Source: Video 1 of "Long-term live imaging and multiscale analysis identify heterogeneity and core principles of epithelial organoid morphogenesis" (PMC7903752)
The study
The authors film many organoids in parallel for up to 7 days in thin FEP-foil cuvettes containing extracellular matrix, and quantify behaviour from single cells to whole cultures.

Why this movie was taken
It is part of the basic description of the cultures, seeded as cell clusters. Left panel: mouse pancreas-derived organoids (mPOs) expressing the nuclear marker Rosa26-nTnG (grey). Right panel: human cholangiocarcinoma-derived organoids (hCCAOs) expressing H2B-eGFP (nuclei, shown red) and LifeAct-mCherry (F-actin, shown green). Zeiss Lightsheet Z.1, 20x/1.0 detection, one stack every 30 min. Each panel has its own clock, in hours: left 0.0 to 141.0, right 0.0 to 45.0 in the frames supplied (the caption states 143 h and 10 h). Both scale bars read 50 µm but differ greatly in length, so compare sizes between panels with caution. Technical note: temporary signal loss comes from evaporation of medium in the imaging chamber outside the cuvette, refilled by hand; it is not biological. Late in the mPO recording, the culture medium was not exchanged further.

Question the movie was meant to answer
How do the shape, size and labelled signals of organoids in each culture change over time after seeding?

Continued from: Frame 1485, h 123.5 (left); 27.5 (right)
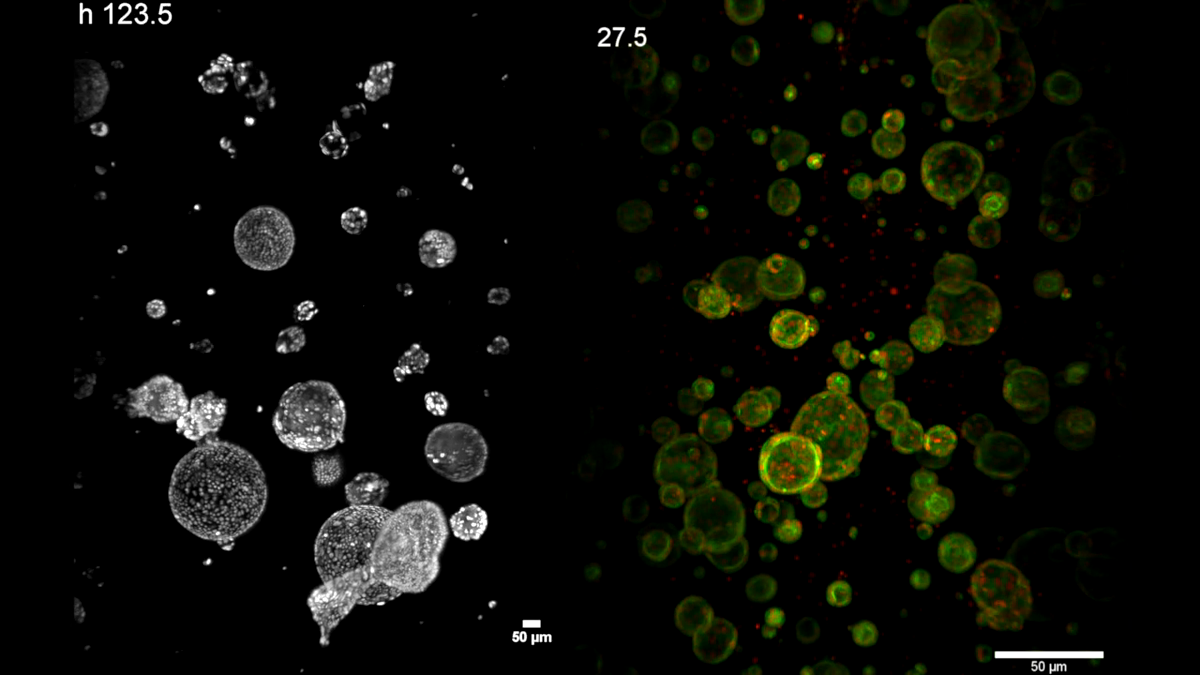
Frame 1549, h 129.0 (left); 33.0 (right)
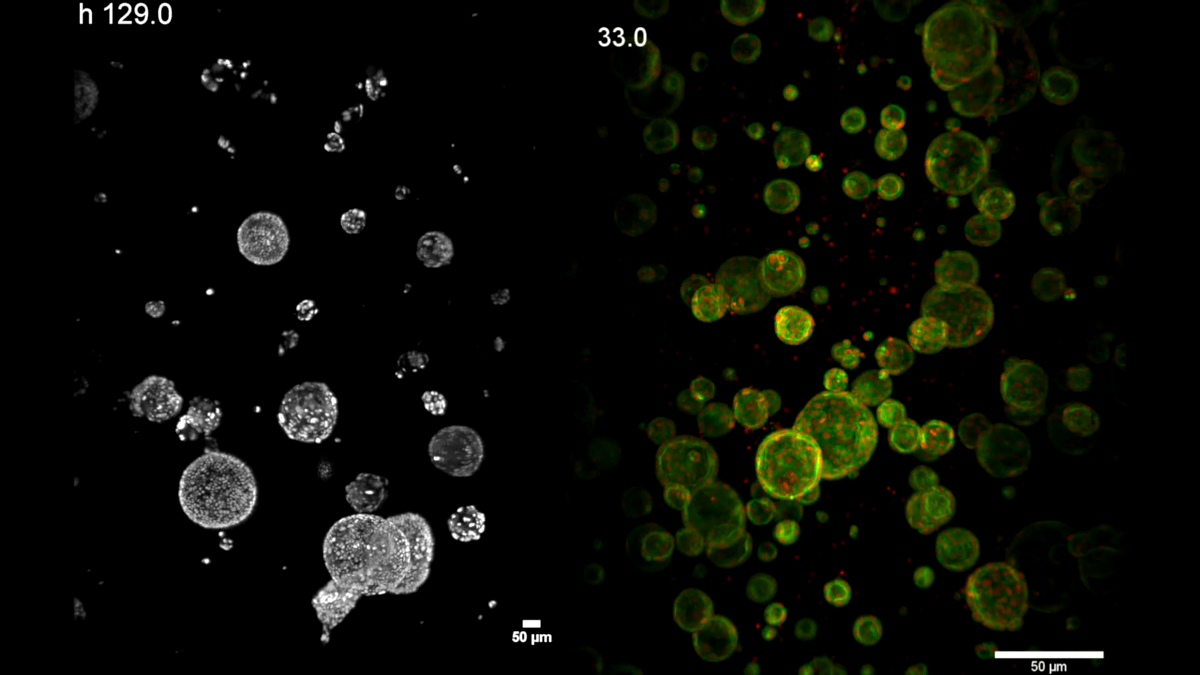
The last holdout mouse cysts are now losing luminal fluid, so earlier differences between cysts mostly delayed failure rather than preventing it. The lower-left sphere holds until about 124.5 h, then narrows steadily by about a fifth, roughly halving its volume if near-spherical. The isolated upper sphere starts at about the same time and shrinks by about a seventh. Both stay smooth and round as their nTnG-marked nuclei draw closer, suggesting that slow leakage or failing ion transport lets an intact wall recoil evenly, with little cell loss. The central mPO also narrows by nearly a fifth, and the largest lower cyst draws back across its round neighbour, exposing more of that shell.

Small mPOs instead disintegrate: the densely nucleated cyst below the central one almost disappears, and the top group disperses into isolated nuclei. Nearby nuclei stay bright, so local death or reporter loss is likelier than evaporation; nutrient depletion may contribute.

The replayed hCCAOs still inflate slightly, and one irregular cyst keeps rearranging its wall.

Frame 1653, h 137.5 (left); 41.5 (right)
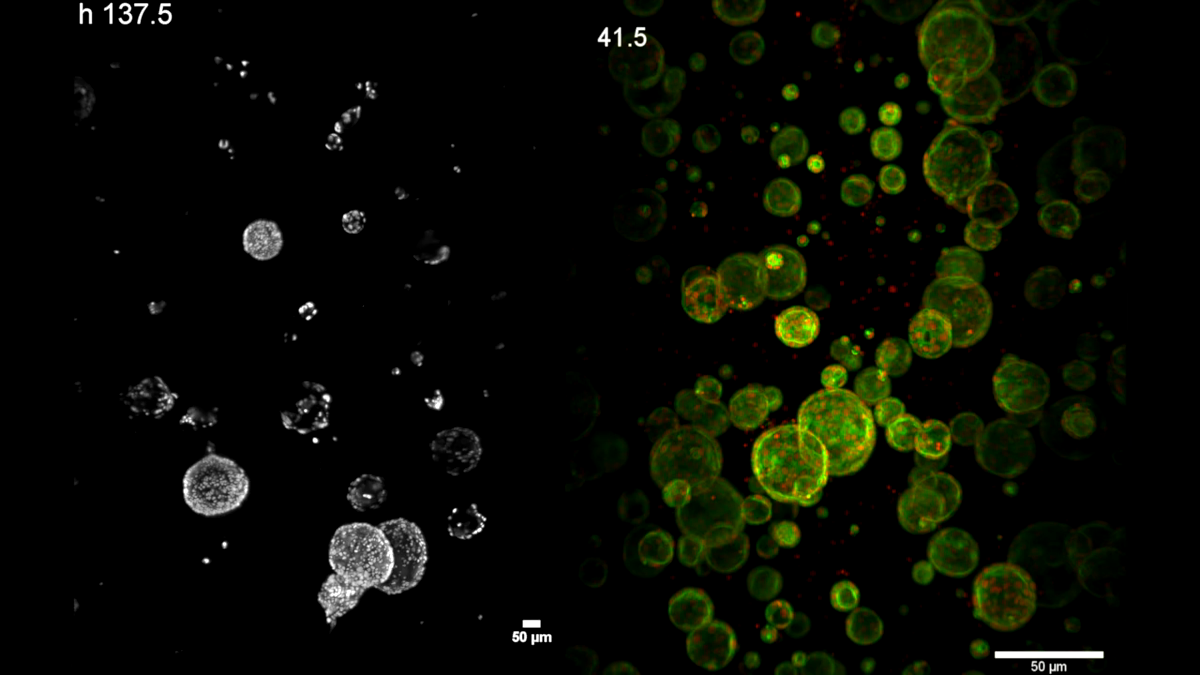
Wall failure now reaches the larger mouse cysts, so my split between small mPOs that disintegrate and large ones that recoil intact no longer holds. The central mPO shrinks as a closed shell until about 134.5 h, then loses nuclei in patches, leaving a gapped ring of bright clumps by 137.5 h. The small mPO to the right of the isolated upper sphere is reduced to a partial arc. Fluid loss would crowd nuclei rather than remove them, so cells are probably dying or detaching; bright clumps may be condensed nuclei. Neighbours stay bright, arguing against evaporation alone.

Densely nucleated walls remain continuous. The lower-left sphere narrows by about a sixth and tapers toward a nucleated strand, which probably tethers its slack wall. The isolated upper sphere narrows by about a fifth, and the largest lower cyst by about a quarter. Crowding thus seems to delay wall breakdown, though not deflation.

In the replayed hCCAOs, the front cyst of the central pair again inflates.

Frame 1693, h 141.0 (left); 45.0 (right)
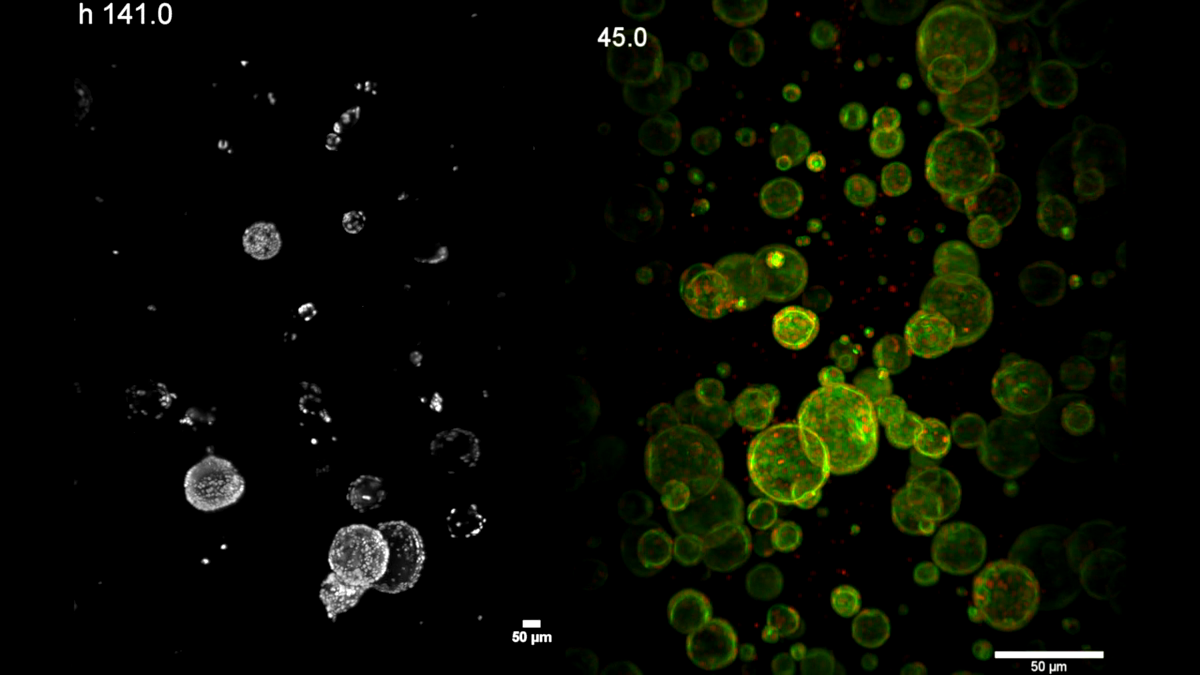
Sparsely nucleated mouse cysts are now losing their walls, while the most densely nucleated ones still mainly deflate. The central mPO keeps a gapped ring until about 138.5 h, then breaks down to a narrow, broken trail of nuclei by 141.0 h. The cyst to its left and the one to its lower right also lose nuclei, leaving open arcs. Fluid loss would crowd nuclei rather than remove them, so cells are probably dying or detaching. Bright nuclei in intact neighbours argue against evaporation as the main cause.

The lower-left sphere, the isolated upper sphere and the largest lower cyst each narrow by roughly a tenth but remain continuous. The upper sphere's nuclei look patchier, perhaps an early sign that its wall is failing too. Depleted medium could explain this late decline, but the movie has no refed control.

The replayed hCCAOs stay inflated and change little, with LifeAct rims intact.

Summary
Both epithelia rebuild from fragments into fluid-filled cysts. Most pieces round up within about 2 h, probably through cortical tension and cell adhesion, and by 13.5 h many are hollow shells. Secreted fluid probably stretches the walls while division adds cells. The hCCAOs inflate steadily to 45 h, some opening late; later right-panel sequences replay this recording.

Mouse cysts instead swell and leak repeatedly. The upper-right one drops in single 30-min steps at 18, 23, 32.5, 65 and 95 h, the central one at 24 h, and several smaller ones between; most refill over hours. Several mPO walls also rotate as sheets of nuclei, stopping one by one between about 43 and 66 h. From about 95 h, collapses accumulate without lasting recovery, and the largest cysts shrink from about 111 h. Small mPOs disperse from about 120 h, and the central cyst loses nuclei after 134.5 h. Failing ion transport, leakage and cell death in unexchanged medium are probable causes, but untested here.

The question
The movie answers this clearly for shape, and partly for size and signal. Fragments at 0.0 h become round cysts in both cultures (69.5 h left; 45.0 h right). mPO size oscillates before it declines (23.5, 24.0 and 65.0 h), then cysts shrink and partly disintegrate (114.5 and 141.0 h); LifeAct-covered area in the hCCAOs roughly doubles from 13.5 to 45 h, and their later fate is unknown. nTnG first traces spreading nuclei, then crowded, brighter nuclei in shrinking walls, and finally patchy loss. Its two whole-culture dark intervals reverse in one step (45.5 to 46.0 h; 69.0 to 69.5 h), fitting evaporation; a fade of edge and rear cysts at about 72 h returns slowly and is probably optical. LifeAct shifts from dense cores to rims, which brighten, and loose H2B spots fall by over half after 16 h, through clearance, dimming or masking by growing cysts. Overlap in projection and different scales prevent precise volumes, cell counts or comparison between cultures.

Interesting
1. Mouse cysts lose an eighth or more of their width within one 30-min step and refill over hours, whereas no followed hCCAO dropped this way in 45 h. Pressure may open junctions that then reseal; in pancreatic organoids, raising epithelial permeability is known to lower luminal pressure (PMC12807866). Drops and recoveries are secure; leakage is inferred. Luminal dye, laser puncture and CFTR inhibition would separate leakage from refilling.

2. Coherent wall rotation, roughly 25-40 µm per hour, stops at different times in different mPOs, without a reversal or size change to mark it. Crowding, neighbours or new basement membrane could arrest it. Rotation is fairly secure, its cause unknown. Tracking nuclei with actomyosin or laminin perturbed would test this.

3. Collapses after 95 h are staggered and no longer recover, and shrinkage precedes nuclear loss in several cysts, including the central one. Densely nucleated walls usually outlast sparse ones. Transport failure may come before death, or early death may open leaks. The order is clear in those cysts, the cause uncertain. Refed controls with live death and tight-junction reporters would distinguish them.

